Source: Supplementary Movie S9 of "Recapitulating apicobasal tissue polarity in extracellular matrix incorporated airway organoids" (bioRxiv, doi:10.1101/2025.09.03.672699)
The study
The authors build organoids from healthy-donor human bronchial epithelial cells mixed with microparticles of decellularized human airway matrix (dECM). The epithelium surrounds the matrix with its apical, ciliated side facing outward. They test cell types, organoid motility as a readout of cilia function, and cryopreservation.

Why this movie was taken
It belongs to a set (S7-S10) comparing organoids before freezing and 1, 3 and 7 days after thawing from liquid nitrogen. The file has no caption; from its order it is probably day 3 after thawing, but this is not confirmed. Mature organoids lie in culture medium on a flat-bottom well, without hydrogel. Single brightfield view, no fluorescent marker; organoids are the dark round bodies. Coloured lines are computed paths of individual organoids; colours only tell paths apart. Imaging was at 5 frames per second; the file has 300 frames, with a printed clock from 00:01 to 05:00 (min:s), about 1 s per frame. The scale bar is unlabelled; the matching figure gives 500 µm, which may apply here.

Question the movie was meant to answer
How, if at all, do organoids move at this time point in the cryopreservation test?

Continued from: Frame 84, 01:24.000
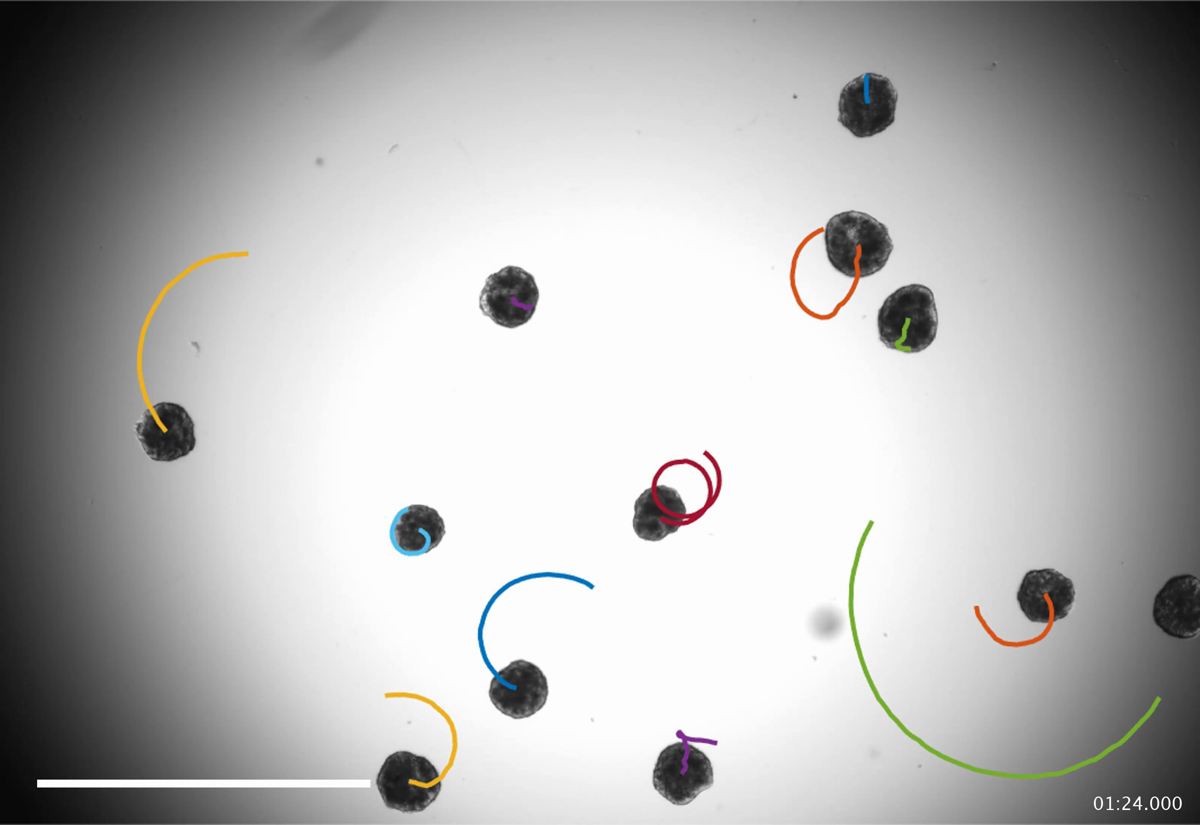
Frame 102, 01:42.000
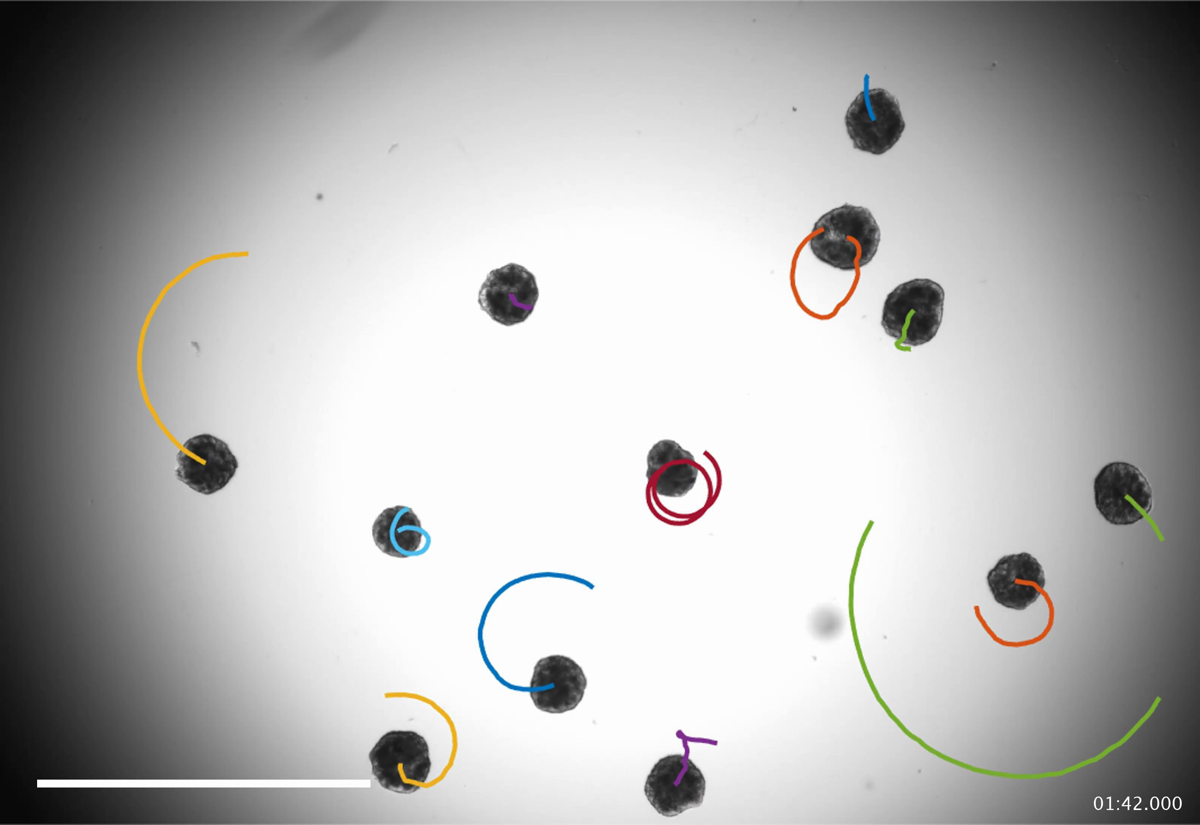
The fastest organoid turns back fully into view, still counterclockwise at about 11 µm/s (if the bar is 500 µm), so its ciliated cells have sustained nearly constant output for over 1.5 minutes. Its separate new path belongs to the same organoid.

The bilobed organoid's small lobe swings another 100–120° clockwise at 4–5 µm/s, and its second lap nearly overlies the first, supporting stable thrust and torque. The smallest organoid also crosses its own earlier path at about 2 µm/s, curling counterclockwise.

The large organoid bears away at about 1 µm/s while the flattened one creeps another direction, widening their gap by 15–20 µm. This weakens the idea that the large one's flow was drawing its neighbour along.

The newly mobile outermost organoid continues at about 1.5 µm/s, bending slightly. The two particles still drift broadly its way, so flow may contribute, but the nearly stationary central organoid argues against one current carrying everything.

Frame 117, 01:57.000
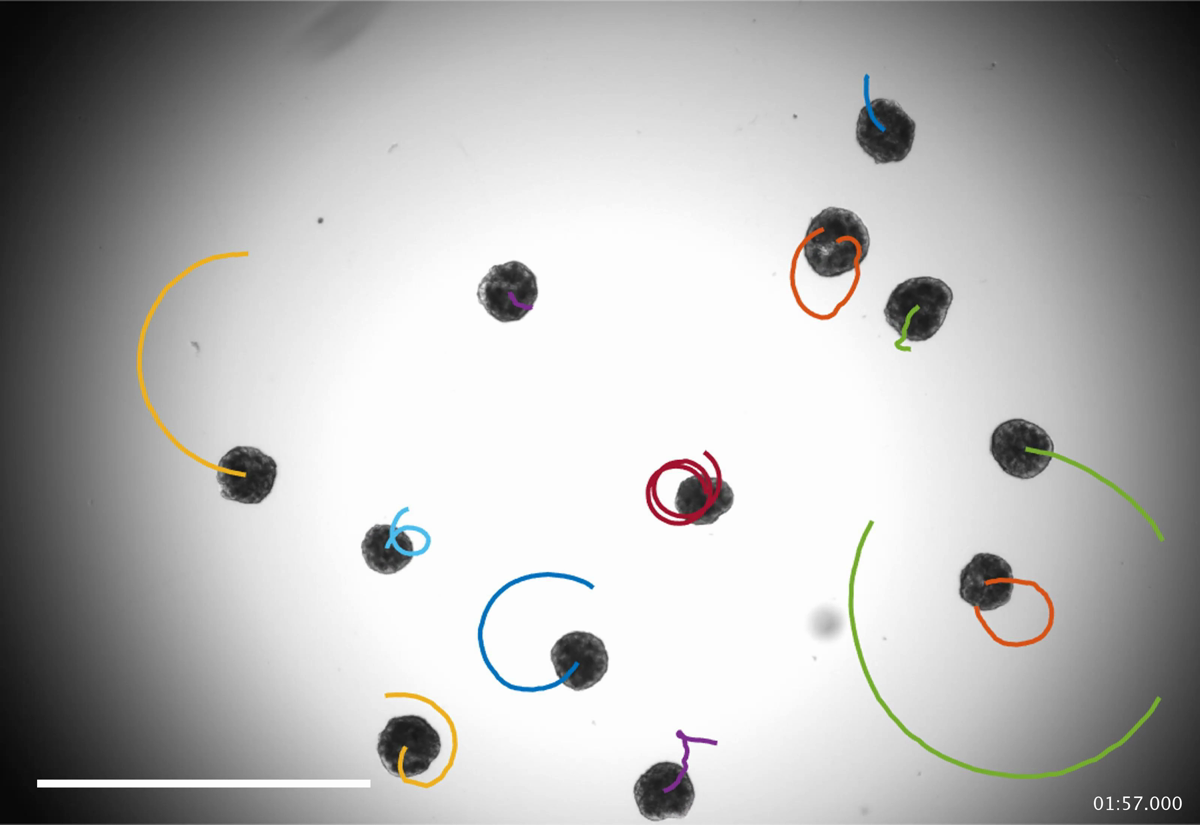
The cilia's thrust–torque pairing now carries several organoids back toward where they began, which suggests that each epithelium's beating layout holds for nearly two minutes. The bilobed organoid finishes its second lap and starts a third at about 5 µm/s (if the bar is 500 µm), its small lobe swinging roughly another 95–100° clockwise. A rounder organoid near the fastest one almost closes a counterclockwise loop at 3 µm/s, so a lobed shape is not needed for circling. The large organoid also nears its starting point, although it still moves at only about 1 µm/s.

The fastest continues at 11 µm/s, with no sign of fatigue. The outermost organoid keeps 1.5 µm/s and its path bends counterclockwise as its body turns about 25° the same way, while the nearest particle drifts at less than half that speed in a slightly different direction. This favours its own ciliary thrust over flow, though the particle may lie at another depth. The central organoid barely shifts, but its body has turned roughly 50° clockwise since the start, which hints at a weak torque of its own.

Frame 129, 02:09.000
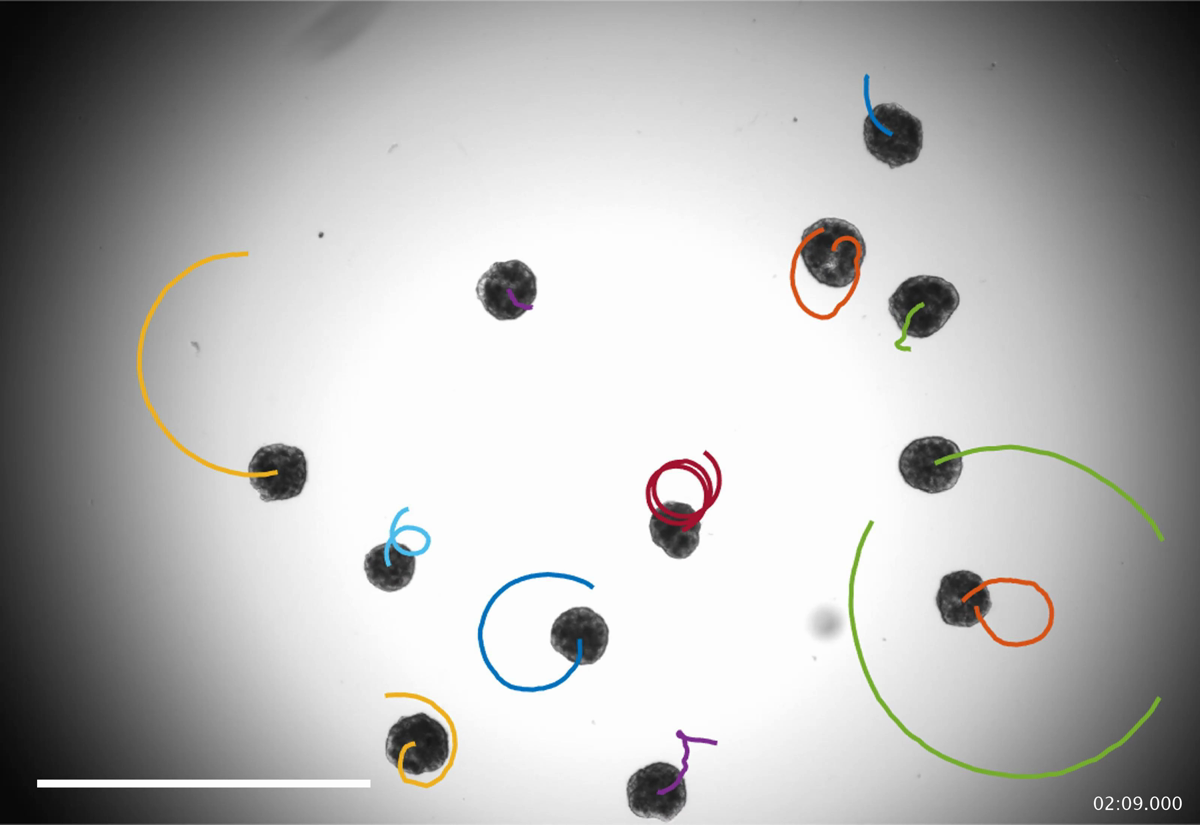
The circling organoids keep their turning sense, so the uneven ciliary layout in each epithelium still sets its course. The bilobed organoid moves along its third lap at about 5 µm/s (if the bar is 500 µm), close to the earlier two, while its small lobe swings roughly 80–90° clockwise. The fastest still makes about 11 µm/s. The rounder organoid near it passes its starting point about 25 µm outside, so its loop does not close exactly; modest drift, tilt or altered beating could explain that.

The other clockwise swimmer, near the well's lower edge, slows to about 1 µm/s and curls tightly inside its earlier arc. Forward thrust seems to be falling relative to torque, perhaps because the body tilts or drags, although weaker beating is possible.

A free particle far from any organoid drifts at nearly 2 µm/s while debris nearby stays fixed, so the medium probably flows locally. The slowest organoids, including the outermost one at about 1 µm/s, therefore remain weak evidence of ciliary propulsion.

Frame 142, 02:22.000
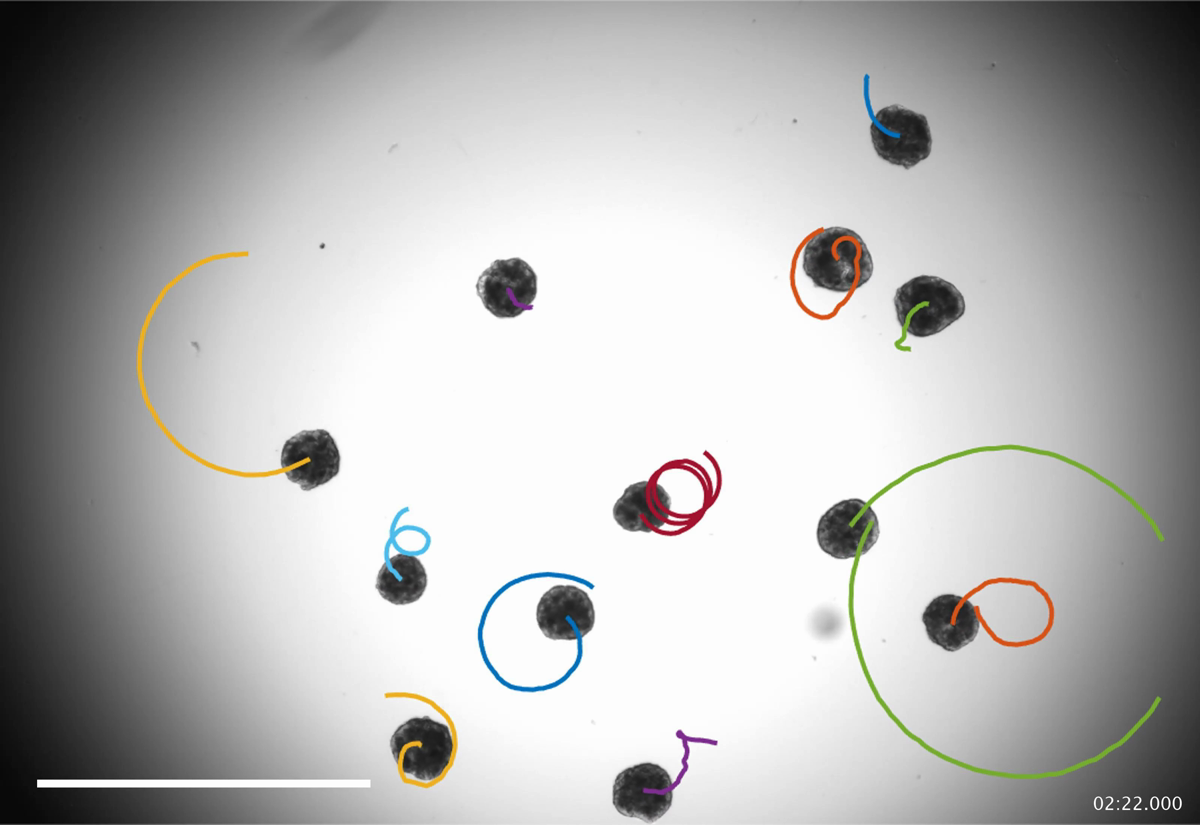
The fastest organoid returns to within about 25–30 µm of its starting point, on a counterclockwise lap roughly 500 µm across (if the bar is 500 µm) that took about 140 s. Both its speed, 11–12 µm/s, and its curvature have held almost constant, so its ciliated cells probably keep a stable beating layout with no sign of running short of ATP. The loop is far wider than the bilobed organoid's because this epithelium produces much more thrust for its turning.

The bilobed organoid keeps about 5 µm/s while its small lobe swings another 70–90° clockwise. Its third lap shifts about 15–20 µm outside the second without losing speed, which suggests drift or tilt of the circle rather than weaker beating. The rounder organoid likewise starts a displaced second lap at about 3 µm/s.

The other clockwise swimmer stays at or below 1 µm/s, so its slowdown persists. The notched organoid picks up to about 1.5 µm/s on an almost unchanged heading, so its thrust had weakened or been opposed rather than been lost. The central organoid barely shifts.

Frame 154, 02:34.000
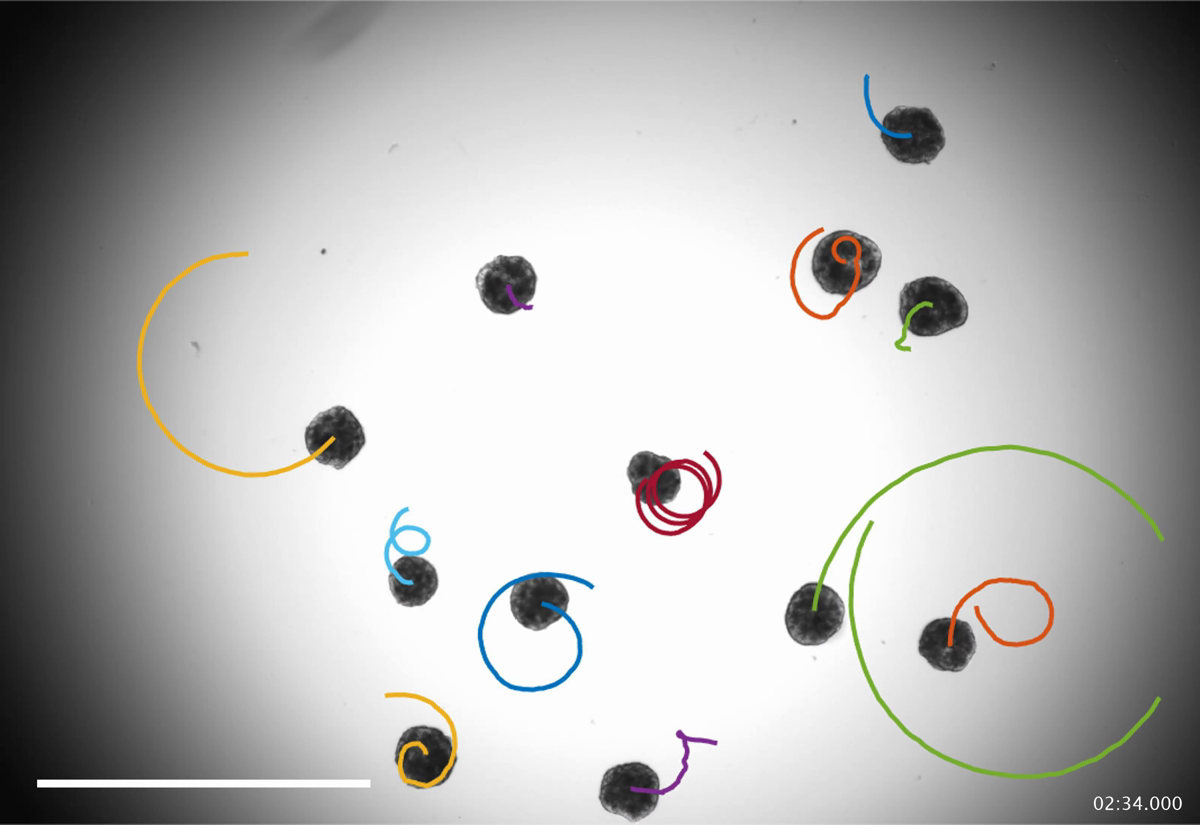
Two slow organoids now turn tightly while making little headway, which suggests that their cilia still deliver torque although forward thrust is small. The large one, clear of its flattened neighbour, has bent counterclockwise through most of a loop only about 40 µm across (if the bar is 500 µm) at about 1 µm/s. The other clockwise swimmer bends roughly another 40° at about 1 µm/s. A general loss of ATP should weaken turning as well as travel, so a tilt that points thrust out of the imaging plane fits better, though uneven weakening or drag from the well remains possible.

The fastest organoid enters its second lap at about 11 µm/s, now some 50 µm outside its first. The bilobed and rounder organoids' laps have shifted the same way, so a slow shared drift of a few tenths of a µm/s may be added to ciliary propulsion. The bilobed one keeps about 4 µm/s, its small lobe swinging roughly 70° clockwise. The central organoid barely creeps. The flattened one hardly travels either, but it has kept turning clockwise at about 1° a second since its encounter with the large organoid, so it too carries a steady torque.

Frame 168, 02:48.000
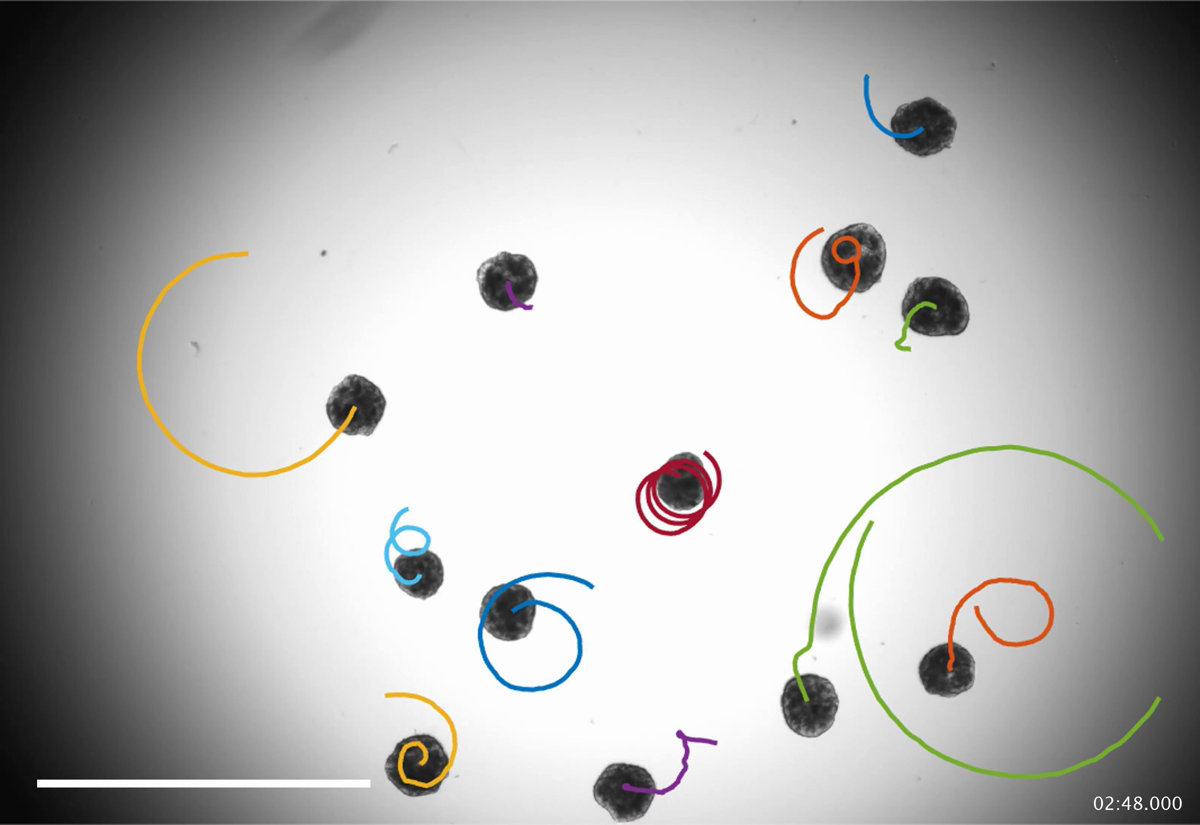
The fastest organoid's path breaks abruptly for the first time, yet its ciliary thrust survives. Around 02:38–02:42 it sidesteps about 20 µm (if the bar is 500 µm), dips from about 11 to 7 µm/s, then resumes its counterclockwise course at 12–13 µm/s. It was passing over a small fixed speck, so it may have struck debris; a brief tilt or a pulse of local flow is also possible. A lasting change in beating is unlikely because propulsion recovers within seconds. The blurred spot it uncovers was there from the start and is probably a mark outside the sample, not shed mucus or cells.

Neighbours falter at nearly the same time. The rounder organoid, about 120 µm away, jogs several micrometres the same way and dips from 3.6 to 1.6 µm/s at 02:43–02:45 before recovering. The notched one jumps about 10 µm in another direction and then stalls. A brief disturbance shared by this part of the well therefore cannot be excluded, although the swimmers farther away hold their speed.

The bilobed organoid slows to 3–4 µm/s, briefly below 2, as its small lobe swings roughly 50° clockwise and projects less from the body. Tilting could explain both without weaker beating.

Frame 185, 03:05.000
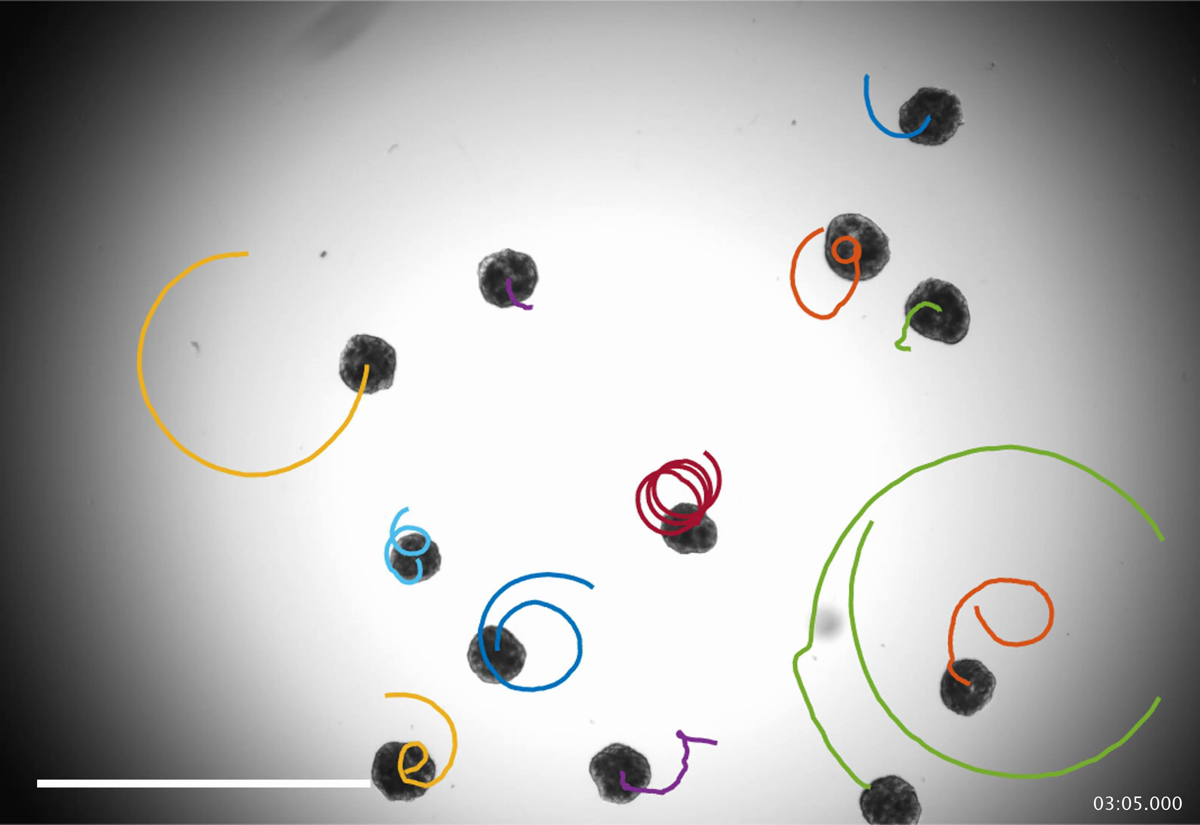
The bilobed organoid regains speed as its small lobe comes back into clear profile, which supports tilting rather than weaker beating as the cause of its slowdown. It starts slowly, then averages 4–5 µm/s (if the bar is 500 µm) over the interval while the lobe swings roughly 90–100° clockwise into a fourth lap.

The fastest organoid keeps about 11 µm/s and its counterclockwise curve until the field edge begins to cut it off. Its sidestep therefore left no lasting change in ciliary thrust or torque, as expected from a brief outside disturbance.

The notched organoid stalls for several seconds, then darts off nearly at right angles, reaching about 5 µm/s for 2–3 s before settling to about 1 µm/s. Its body hardly rotates, and a burst this short looks more like release from drag or contact than a rebuilt stroke, though a roll that redirected its thrust is possible. The large organoid closes its tight counterclockwise loop, 35–40 µm across, at about 1 µm/s, and the other clockwise swimmer closes one of similar width at 1–1.5 µm/s, showing that torque persists at low speed. The central organoid still barely shifts while turning slowly clockwise.

